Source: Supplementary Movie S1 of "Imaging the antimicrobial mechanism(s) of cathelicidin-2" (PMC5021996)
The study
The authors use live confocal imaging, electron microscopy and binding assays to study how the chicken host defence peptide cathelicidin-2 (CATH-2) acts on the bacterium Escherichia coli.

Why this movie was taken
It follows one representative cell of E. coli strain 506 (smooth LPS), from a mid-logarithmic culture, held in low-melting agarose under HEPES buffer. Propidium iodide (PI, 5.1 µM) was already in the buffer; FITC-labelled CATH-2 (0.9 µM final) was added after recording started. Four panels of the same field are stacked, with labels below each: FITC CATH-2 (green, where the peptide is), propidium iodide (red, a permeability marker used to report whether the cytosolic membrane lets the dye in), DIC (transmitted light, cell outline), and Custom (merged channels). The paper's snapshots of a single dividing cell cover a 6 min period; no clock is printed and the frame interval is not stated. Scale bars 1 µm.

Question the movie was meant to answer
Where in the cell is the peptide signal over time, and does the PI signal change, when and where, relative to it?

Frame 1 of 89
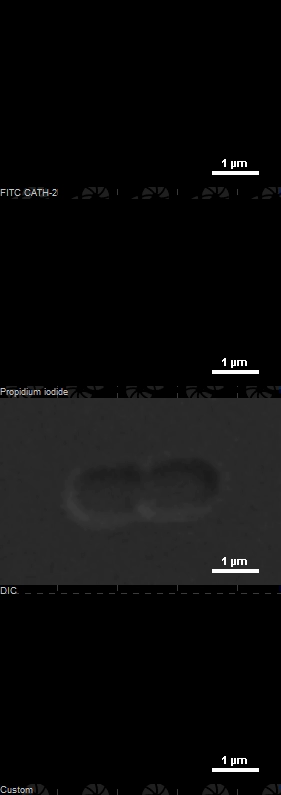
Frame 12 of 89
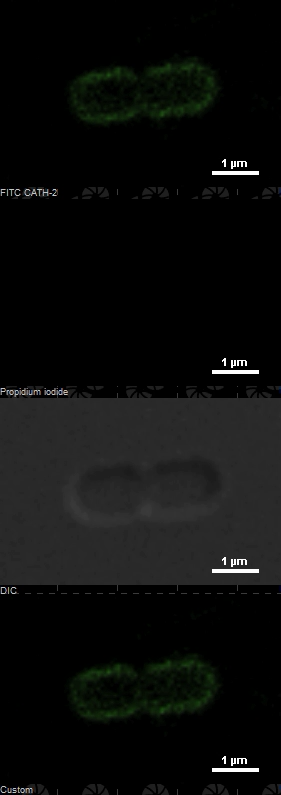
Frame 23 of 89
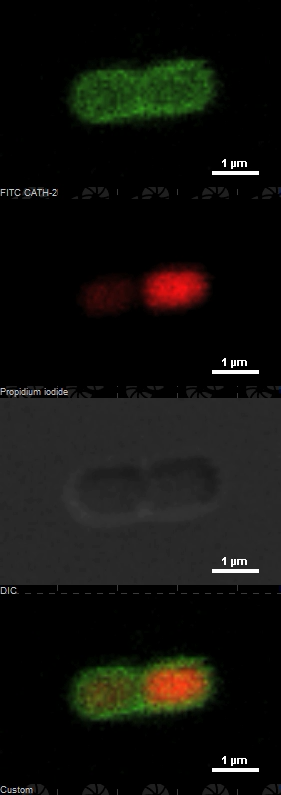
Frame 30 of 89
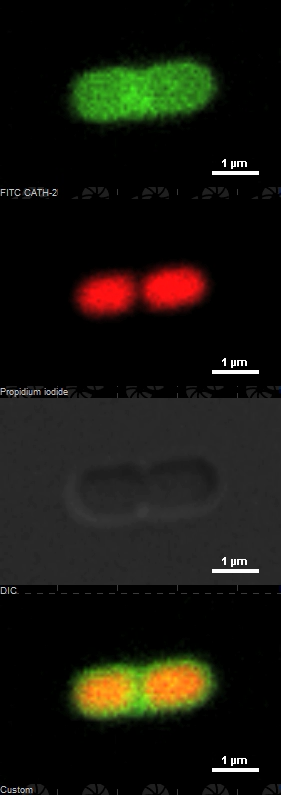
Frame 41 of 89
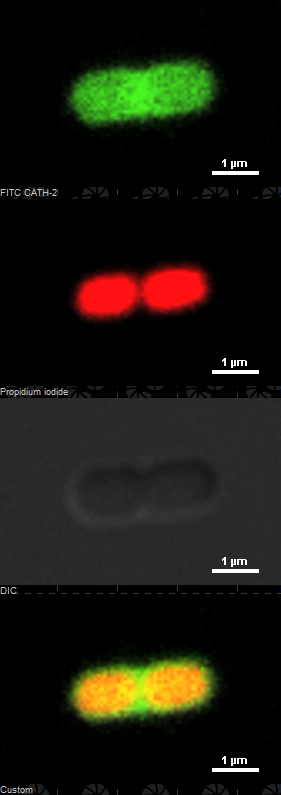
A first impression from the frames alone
Sister halves of one dividing cell lose their PI barrier separately. Seen: PI stains one daughter clearly at frame 18 while the other is dark. A trace appears in the second at frames 20-21 and weak staining by frame 23, with a PI-poor gap between them. Both rims carried similar peptide beforehand. Known: a small dye should cross an open cytoplasm within a frame or so. Inference: the cytoplasms were already closed off, and breach is a discrete event in each compartment, not a smooth function of bound peptide. The background describes one dividing cell and does not mention this. The alternative is a constricted channel plus dye trapping on nucleic acids.

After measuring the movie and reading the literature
Halves of a dividing bacterium let dye in separately
In 3 of 3 pinched, dividing E. coli attacked by a host defence peptide, one half started taking up a dye 20 to 93 seconds before its still-attached sister half, while both unpinched rods filled almost evenly.

A dividing E. coli becomes two closed compartments inside a still-joined envelope. The question is whether an antimicrobial peptide breaches the pair as one cell or as two. The direct tests, a septum marker, photobleaching across midcell and a non-binding dye, are absent and cannot be run here, so septum closure stays an inference.

What is seen is firm. In S1 propidium iodide appears in the right half at frame 17; the left stays below the display floor until frame 20-21, then rises equally fast. The lag is 5-6 frames, about 20-24 s using the S2 clock. Rim peptide was within about 10% beforehand, though interior green was higher in the half that went first.

S2 has three constricted cells and two rods. One constricted cell is the S1 cell, shifted by one frame, so there are three distinct constricted cells overall. All 3 of 3 are staggered, by about 20, 61 and 93 s; neither of 2 rods is, their ends differing by 1-3 frames. In the 61 s case most of the second half is still at zero while its sister is at plateau, and then fills quickly.

The best reading is that the cytoplasms were already, or nearly, sealed and each membrane failed at its own time. Several measurements pull the other way. The first signal in the late half leans towards the septum in 2 of 3 cells, as a small leak would. The late rise is slower in 2 of 3 S2 cells. The right-hand half led in 3 of 3 cells and slightly in both rods, so a directional exposure may set the order. One constricted cell and both rods fill gradually, so 'discrete event' is not general, and slow rods are a weak control. Sisters differ in visible peptide at onset in 3 of 3, but peptide signal rises with time and FITC is not a clean measure of amount. An earlier impression that the peptide step was confined to one half of a cell did not survive: green rose in both.

The source paper already displays the effect. Fig 2a-c show one half stained first and Fig 2b plots both halves, but the text does not discuss it and gives 93 s as first PI detection. Supplementary Fig 5 is too coarse to test it. The nearest outside paper opened, PMC6298785, shows abrupt and heterogeneous LL-37 entry between cells, not between joined sisters. Three closely related papers could not be opened.

Overall: real, repeated in two further cells, unsurprising if septa are closed, and plotted but unremarked in the paper.

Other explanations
1) Narrow open neck plus dye trapping on nucleic acids (about 20%). For: the septum-leaning first signal in 2 of 3 cells; slower late rise in 2 of 3; the 20 s S1 lag alone cannot exclude it. Against: 61 and 93 s lags, a near-zero late half beside a plateaued sister in cell 1, and in S1 a late rise as steep as the first.
2) A directional difference in peptide or dye exposure sets the ORDER (about 35%; it adds to separation rather than replacing it). For: the right-hand half first in 3 of 3 cells, rods slightly so too; more interior green in the early half of S1. Against: rims nearly equal in S1; the lag differs widely between cells, and rods show only 1-3 frames.
3) Focus or tilt hiding the second half (under 5%). Both halves are visible in DIC and green before PI, and both end at the same PI level.
4) Clipping or saturation (under 5%). Very low PI is hidden, but order and lag hold across thresholds.
5) Two already separate, touching cells. DIC cannot tell; if so the result is ordinary cell-to-cell variation and is compatible with the main explanation.

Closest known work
PMC5021996 (source, opened): plots the two-step PI in one cell; gives no interpretation. This is the nearest. Left as new: the stagger in the 2 further constricted S2 cells, its near-absence in 2 rods, and the separate-breach reading.
PMC6298785 (passages read): LL-37 translocation into single E. coli is abrupt, varies over 30 min between cells, depends on cell cycle; mini-cells absorb more slowly than neighbouring mother cells. Same: cell-to-cell timing of entry. Differs: no unseparated sister PI comparison in the passages read.
PMC5509375 (passages): septating cells lose the outer membrane barrier earlier, peptide starts at the septum. Differs: no separate inner membrane breach of the halves in those passages.
PMC11774018 (passages): higher susceptibility near division. PMC8880245 (passages): melittin bubbles at the septum. Neither compares sister halves in those passages.
PMC6338858, PMC7886145: no match to septum/daughter terms. PMC8418109: constriction; no closure test in passages.
PMC3080975, PMC3813965, PMC3625923 could not be opened. They are the likeliest places for a prior report, so absence in print is not established.

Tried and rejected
Counting S2 as three independent repeats: rejected, one cell is the S1 cell. Raw red in the S2 overlay as PI: rejected, green bleeds into red; corrected on unbreached rods. The frame 20-21 trace as blur from the bright half: rejected by the right-pole edge control. A half-confined peptide step in S2 cell 4: withdrawn, because green rose in both halves between frames 24 and 32 (23 to 67 early half, 26 to 50 late half). One fixed peptide threshold: not supported. Ten literature searches gave no report of sister halves breaching separately beyond the source figure.

